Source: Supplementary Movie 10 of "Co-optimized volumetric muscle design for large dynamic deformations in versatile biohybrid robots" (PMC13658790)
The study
The authors use computer simulation to design centimetre-scale actuators, then build them by growing a layer of skeletal muscle tissue from C2C12 mouse myoblasts on a 3D-printed, microgrooved hydrogel scaffold (each scaffold about 15 × 3.5 × 1 mm), and test how they move.

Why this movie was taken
It is part of the tests of joining units into larger devices. Two actuators were matured separately, then attached through their scaffold layers with a tissue adhesive. The pair lies in a bath and is paced by electric field pulses at 3 V/cm, at 2 Hz and at 3 Hz; the label at top left gives the pacing frequency. Single greyscale view, with no fluorescent marker. Scale bar 5 mm. No clock is printed and the frame interval is not stated. The small round bright dots around the device are not identified in the paper. A companion movie shows a single unit under the same pacing.

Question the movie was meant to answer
How does a two-unit actuator move when paced, and does the movement depend on pacing frequency?

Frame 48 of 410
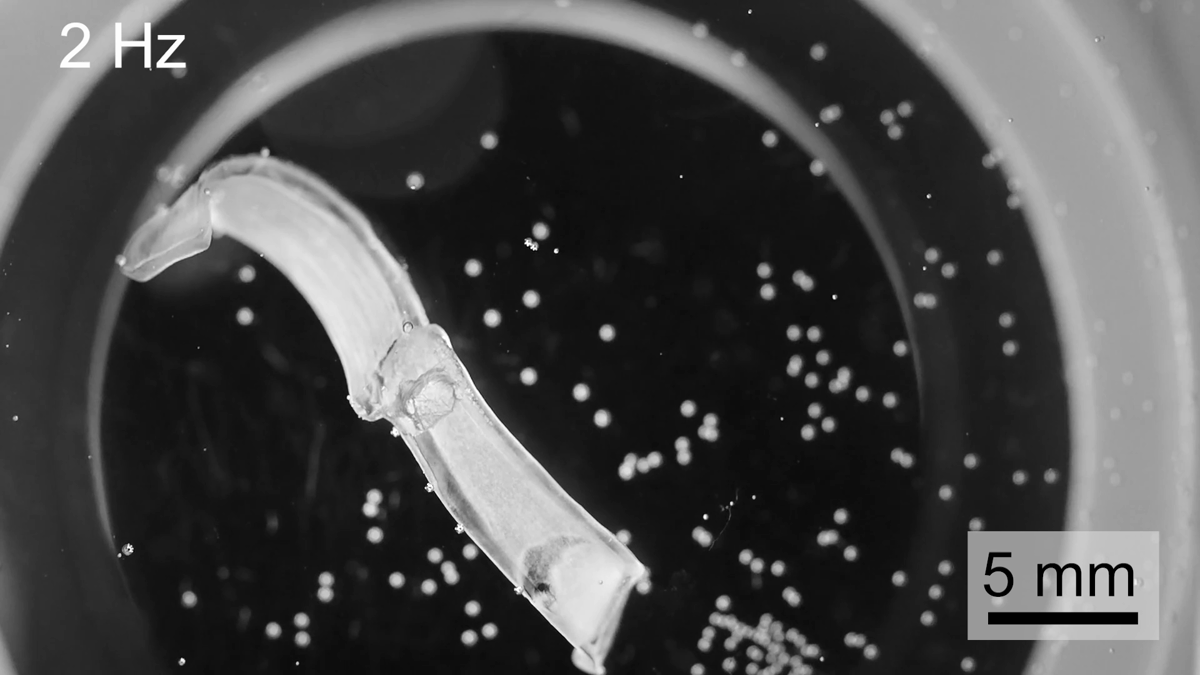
The device is two sheets of engineered skeletal muscle, each grown on its own flexible hydrogel and coupled end to end by adhesive between the scaffolds. In C2C12 cultures, myoblasts fuse into multinucleated myotubes, and microgrooves align them so that their forces add along the strip. Each field pulse should depolarize the myotube membranes, release calcium from the sarcoplasmic reticulum and trigger a brief actomyosin twitch. Muscle shortening against one face of the scaffold bends it; as calcium is pumped back, the elastic gel recoils. No nerve is present, so the shared field should time both units, while force passes between them through the glued joint. Going from 2 to 3 Hz cuts the time between pulses from 500 to about 333 ms, testing whether the tissue still relaxes between twitches and how the joined body and surrounding fluid respond.

The pair is already bent: the upper unit curves strongly, with lengthwise-streaked, opaque tissue inside a clearer outer gel margin, while the lower unit curves gently the opposite way. This S-shape probably reflects resting tension in muscle layers facing opposite sides, though adhesive assembly could contribute. The label reads 2 Hz, but one frame cannot separate resting curvature from an ongoing twitch.

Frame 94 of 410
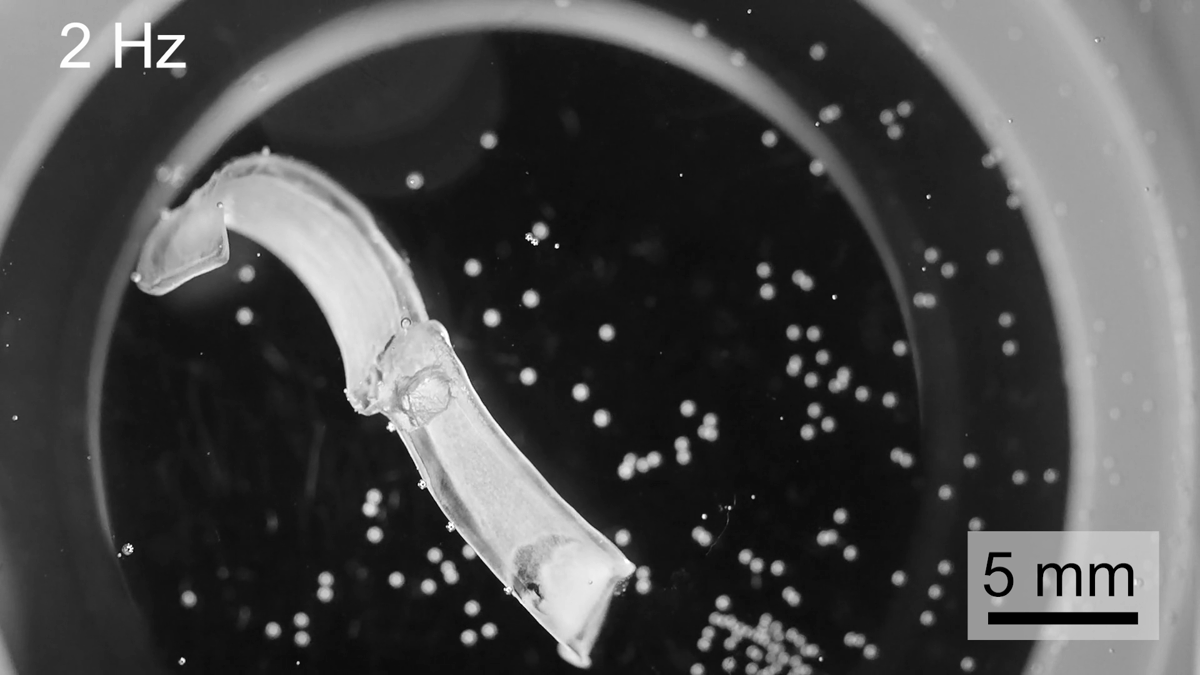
The two muscle units have begun twitching together, and their first few relaxations are incomplete. From the opening posture the curved unit's tip is pulled about 1.2 mm toward the joint; four contractions follow one another at an even interval, which at 2 Hz means 25 frames per second. The lower unit's far end is drawn in with each one, starting at the same moment, so the pair shortens by roughly 2 mm. Shared onset fits one field exciting both tissues, although pull through the adhesive could add to it.

The opening posture was therefore close to rest, and the S-shape belongs to the relaxed device. The first reopening stops about 0.6 mm short of it, the next 0.5 mm and the third 0.3 mm. The muscle still carries tension when each early pulse arrives, but less at every beat, so recoil is becoming more complete. Probably calcium clearance or cross-bridge release speeds up with activity; a gel or tip freeing itself from the surroundings could look alike.

The last view catches the device partway through its recoil. The dots hold still and the joint moves only 0.1–0.2 mm, so this is flexing, not clear travel.

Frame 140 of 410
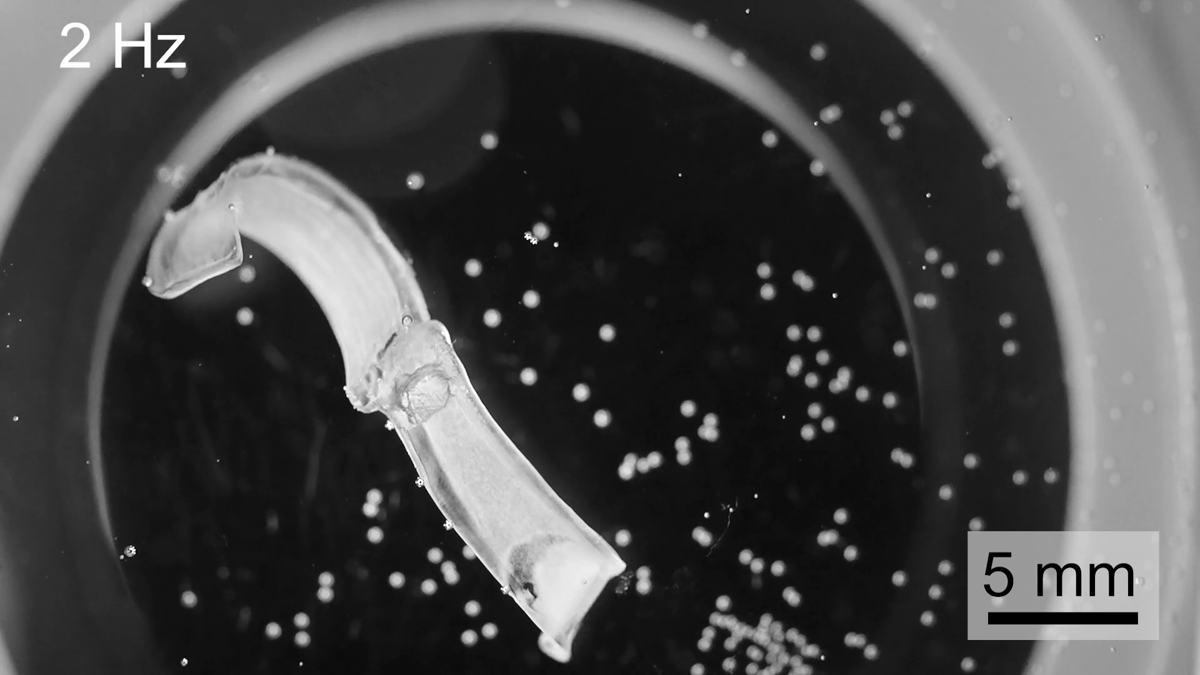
The muscle units have settled into a steady 2 Hz beat in which each twitch is followed by nearly full recoil. The curved unit's tip travels about 1.1 mm toward the joint and back at every beat, and the reopened posture now falls only 0.2–0.3 mm short of rest, less than after the first twitches. With the lower unit's far end drawn in at the same time, the pair shortens by nearly 2 mm per beat.

Shortening takes roughly 100 ms and recoil about 150–160 ms, as expected if cross-bridges engage quickly after calcium release while relaxation waits on calcium reuptake, elastic recoil and fluid drag. Calcium itself is not seen, but 500 ms evidently leaves enough time to relax, and the improving reopening argues against contracture.

The joint returns close to its place among the dots after each stroke. The pair does turn slowly about it, by roughly a degree here, so inward and outward strokes probably do not cancel perfectly, though a weak bath current could also turn it.

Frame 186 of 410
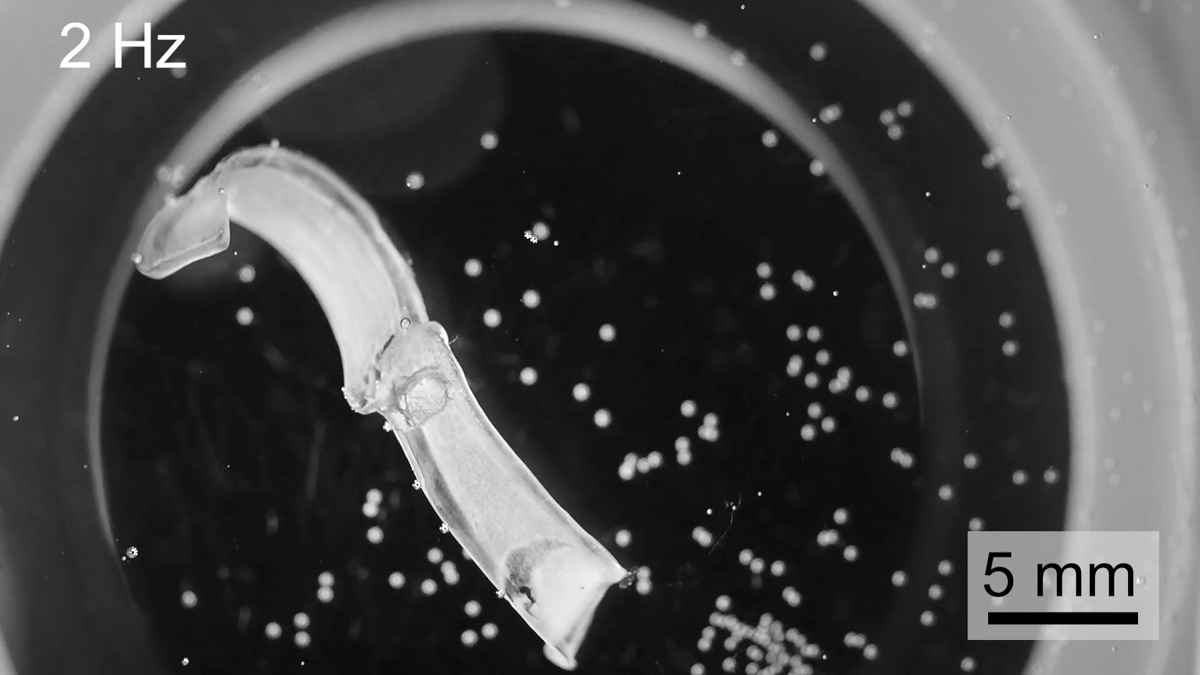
The paired muscle units continue the same beat-by-beat shortening and recoil at 2 Hz, with no sign of fading or building tension. Each contraction draws the curved unit's tip in by about 1.1 mm and each recoil returns it to the same reopened posture within a few hundredths of a millimetre; the last view catches the start of a new twitch. This argues against marked fatigue or a steadily shortening resting length, so excitation and relaxation appear stable.

The stroke is uneven between units: the curved unit's tip moves about one and a half times as far toward the joint as the straighter unit's far end (about 0.7 mm). Stronger muscle, a softer gel or the unit's greater curvature could produce this, as could more floor contact beneath the lower unit; the movie cannot separate these.

That asymmetry might produce a net push. The joint itself nearly returns after every beat, but the whole pair keeps turning slowly about it, close to another degree, the curved tip drifting back in the direction of its outward stroke. Pacing therefore produces reliable bending and perhaps a slow pivot, not clear locomotion.

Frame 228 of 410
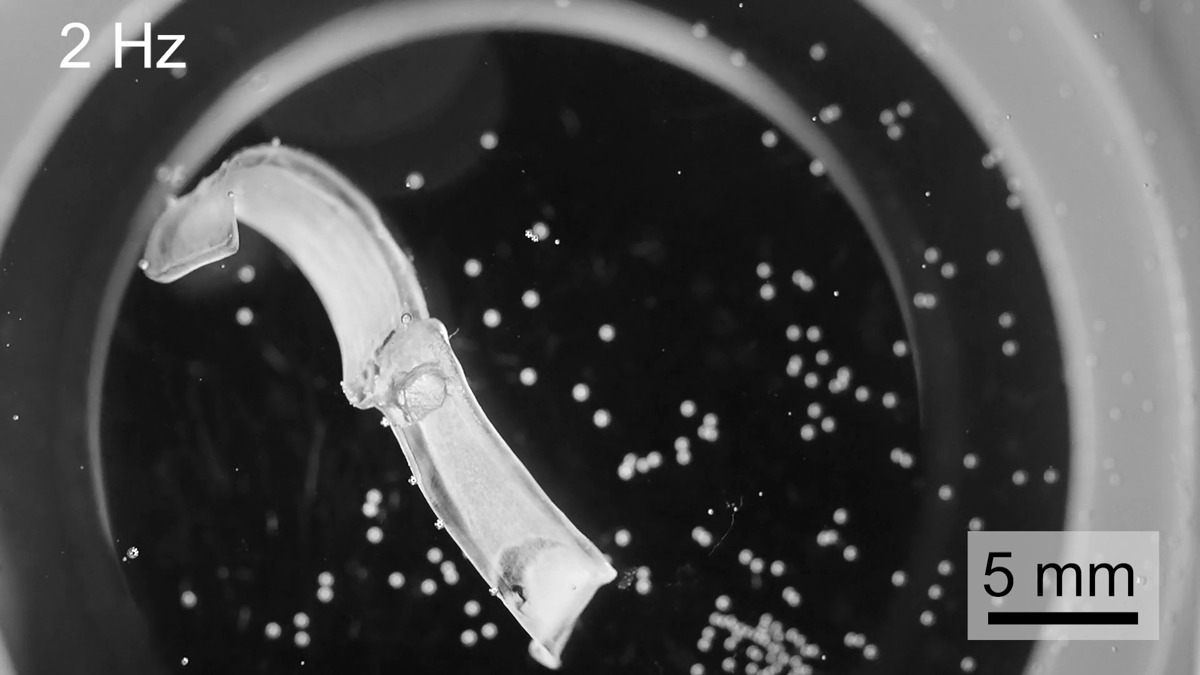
The two muscle units are still cycling between twitch and recoil at 2 Hz, starting each contraction together but not finishing it together. The straighter unit's far end reaches its tightest posture one to two frames (about 40–80 ms) before the curved unit's tip. In the last view the straighter unit has already begun to re-extend, while the curved unit is still near its fullest curl.

A simultaneous start is what one would expect if the shared field excites both tissues directly; each then shortens and recoils at its own rate, set by calcium handling, muscle strength, gel stiffness and load. The curved unit's longer swing through the fluid may be enough to delay its peak, so the offset need not mean slower muscle.

Stroke holds at about 1.1 mm and recoil has quickened slightly to around 140 ms, so there is no visible fatigue. The pair has now turned by about 3° since the beat became steady, both arms by the same amount, while the joint has shifted only about 0.15 mm. That is a small net pivot, probably driven by uneven strokes, although a bath current could contribute.

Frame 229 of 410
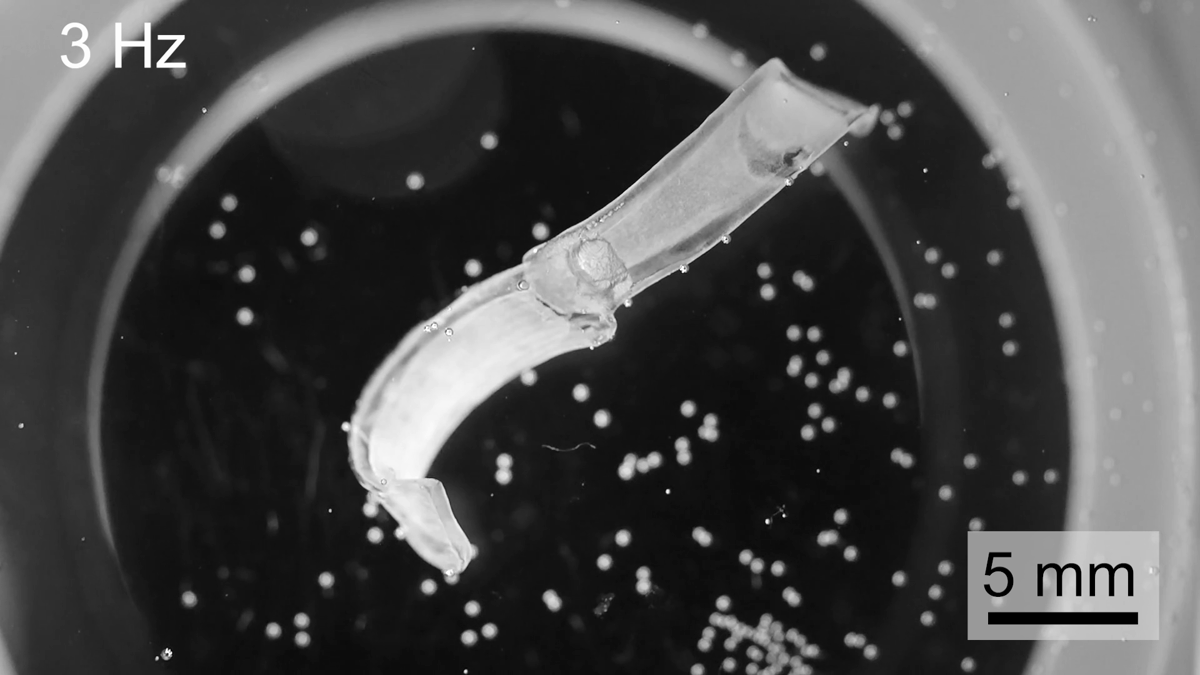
The pacing label has moved to 3 Hz, which leaves the muscle about 333 ms to contract and recoil instead of 500 ms. The recording also restarts here: the same device has turned about 90° and its joint sits some 7 mm away, a jump no twitch could make in one frame. It cannot be counted as travel; the device may have been repositioned or moved off camera.

Each unit keeps its built-in bend, so the S-shape belongs to the device, through resting muscle tension or set gel curvature, and not to where it lay. The strongly curved unit is more open than in any reopening between steady 2 Hz beats, by about a quarter of a millimetre, and matches the posture that opened the 2 Hz recording. The muscle has therefore probably been resting and has lost the last of the tension it carried during pacing.

The dots hold their places, including ones uncovered beneath the old position, so they probably lie on or below the floor: good landmarks, but their stillness does not rule out fluid flow.

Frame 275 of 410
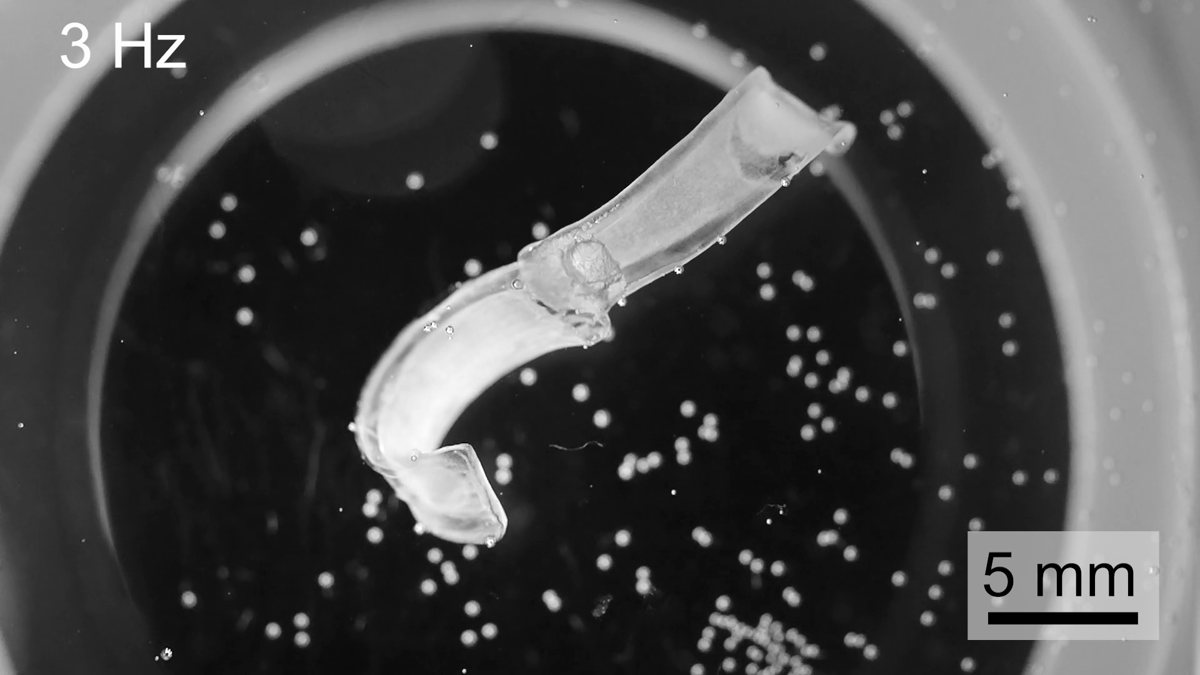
The paired muscle units, now paced at 3 Hz, hold part of their contraction between beats. The first twitch shortens the pair by about 2 mm, and the strongly curved unit then reopens slowly and only part way. The second clear twitch comes about 0.65 s later, two pulse intervals, so one pulse seems to have been missing or to have failed to excite either tissue.

After that a twitch comes about every 333 ms, and each starts while the curved tip is still about 1 mm short of its rested posture. The beat-to-beat stroke falls to 0.4–0.6 mm, about half that at 2 Hz, and the curl becomes deeper than any seen at 2 Hz. Twitches therefore partly sum, an unfused contraction with visible ripple. Probably the next pulse arrives before calcium is fully recaptured and the gel has recoiled; fluid drag could slow the recoil too. The straighter unit's far end is drawn in as well, leaving the pair about 2.3 mm shorter.

The tip turns more of its face into view, suggesting twisting or out-of-plane bending. The joint shifts only about 0.2 mm while both ends draw inward: shortening, not travel.

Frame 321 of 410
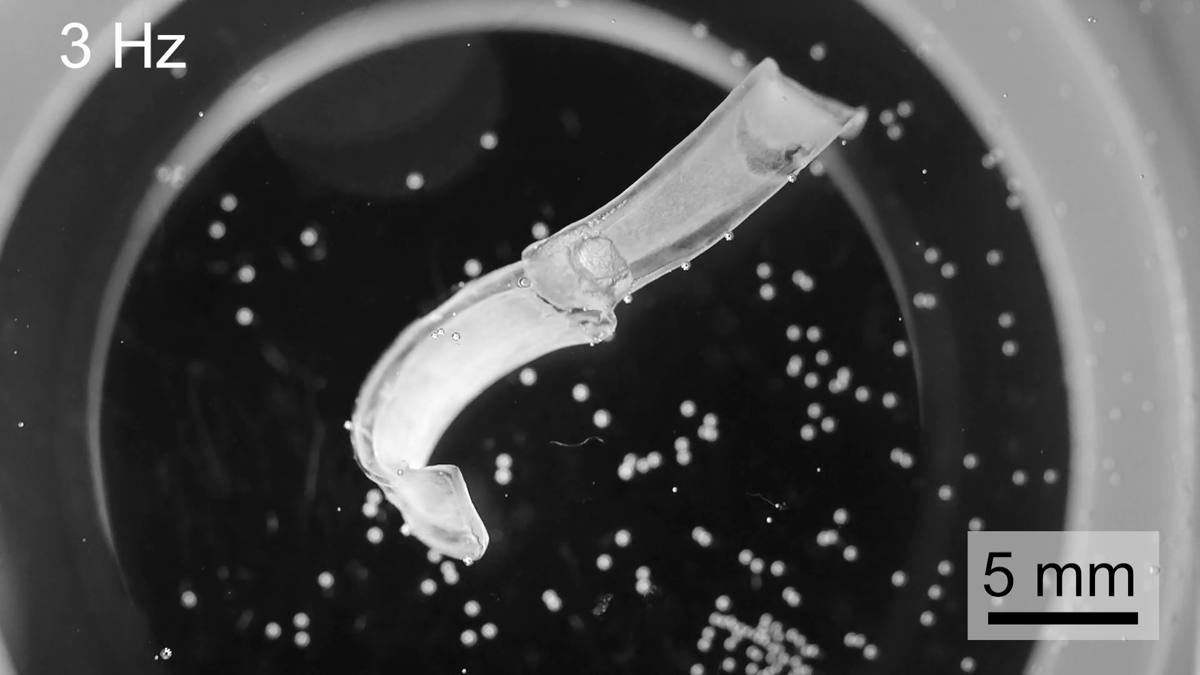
The paired muscle units are learning to relax between beats at 3 Hz, in the loose sense that each recoil gets further than the last. Twitches continue at every pulse, but the curved unit's reopened tip moves from about 1.1 mm to 0.5 mm short of its rested posture, while its most curled posture also eases by about 0.2 mm. The stroke of each beat therefore grows from roughly 0.45 to 0.75 mm, and the partial summation of twitches is waning.

Recoil is quicker as well as longer: it now returns about 0.8 mm in 100 ms, against 0.7 mm in about 250 ms after the first 3 Hz twitch. Faster calcium recapture or cross-bridge release with continued activity is a plausible cause; lower held tension, or a tip that moves more freely through the fluid, could contribute. The improvement repeats the shorter one at the start of 2 Hz pacing.

The last view catches a reopened moment. The joint has shifted about 0.25 mm toward the straighter unit since the last view. Part of this belongs to the stroke and part follows the gradual re-lengthening, so it is not clear travel.

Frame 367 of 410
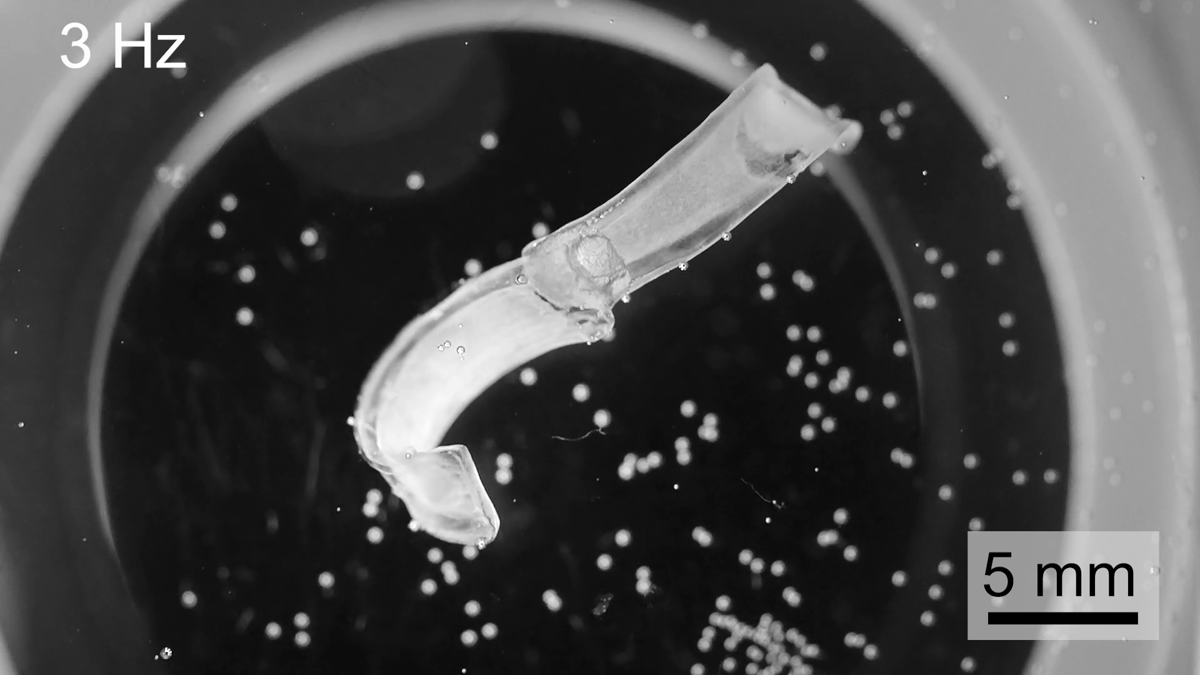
The muscle of both units keeps twitching with each 3 Hz pulse, and the recoil between beats goes on improving. The curved unit's tip now reopens to about 0.3 mm short of its rested posture, close to its reopening at 2 Hz, and its deepest curl eases by a further 0.1 mm. The stroke grows from about 0.75 to 0.9 mm per beat; the last view happens to catch a contraction near its peak.

Tension held between beats is therefore nearly gone even though the pulse rate is unchanged. Pulse interval alone does not set the stroke; the tissue's recent activity matters too, probably through how fast it relaxes, though calcium and force are not measured.

Loose fibres beside the device and small floating specks that had stayed put now drift by a few tenths of a millimetre, while the floor dots stay still. The drift starts as the strokes enlarge, suggesting that the beating stirs some fluid, though gentle background flow is possible. The joint still returns to within about 0.1 mm of its place after each beat.

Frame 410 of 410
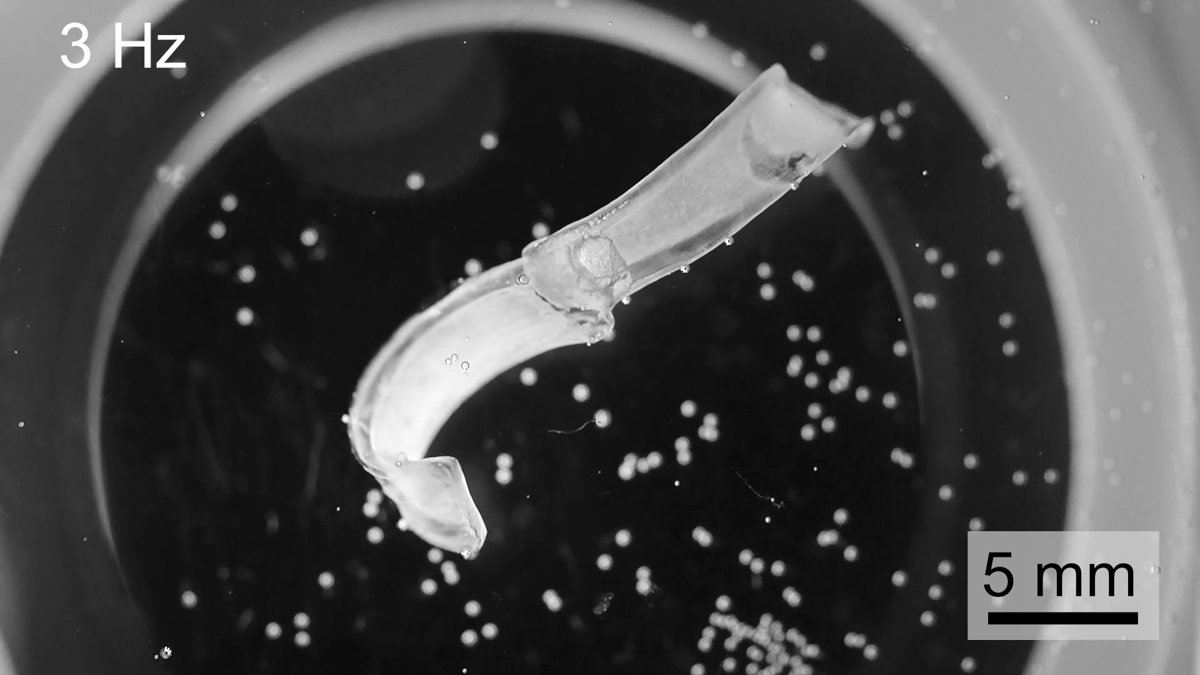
At 3 Hz the muscle of both units has now reached a steady beat. Each pulse draws the curved unit's tip in by about 0.9 mm, and each recoil returns it to about 0.25–0.3 mm short of the rested posture, as at 2 Hz. The straighter unit's far end draws in and releases with it. The last view shows the pair reopening after a contraction that peaked three frames earlier.

Shortening takes about 70–95 ms, the curl is held for a frame or two, and recoil then takes roughly 100–130 ms. That brief hold is consistent with cross-bridges staying engaged until calcium falls. With both phases this short, 333 ms is enough for almost complete relaxation, so sustained fused contraction is excluded at this stage. The stroke is still some 15–20% smaller than at 2 Hz, because the tip curls in less far.

The joint shifts by less than 0.1 mm between equivalent phases, while the pair turns by about a degree and a loose fibre drifts a little further. The device flexes steadily, perhaps with a slow pivot, and shows no clear travel.

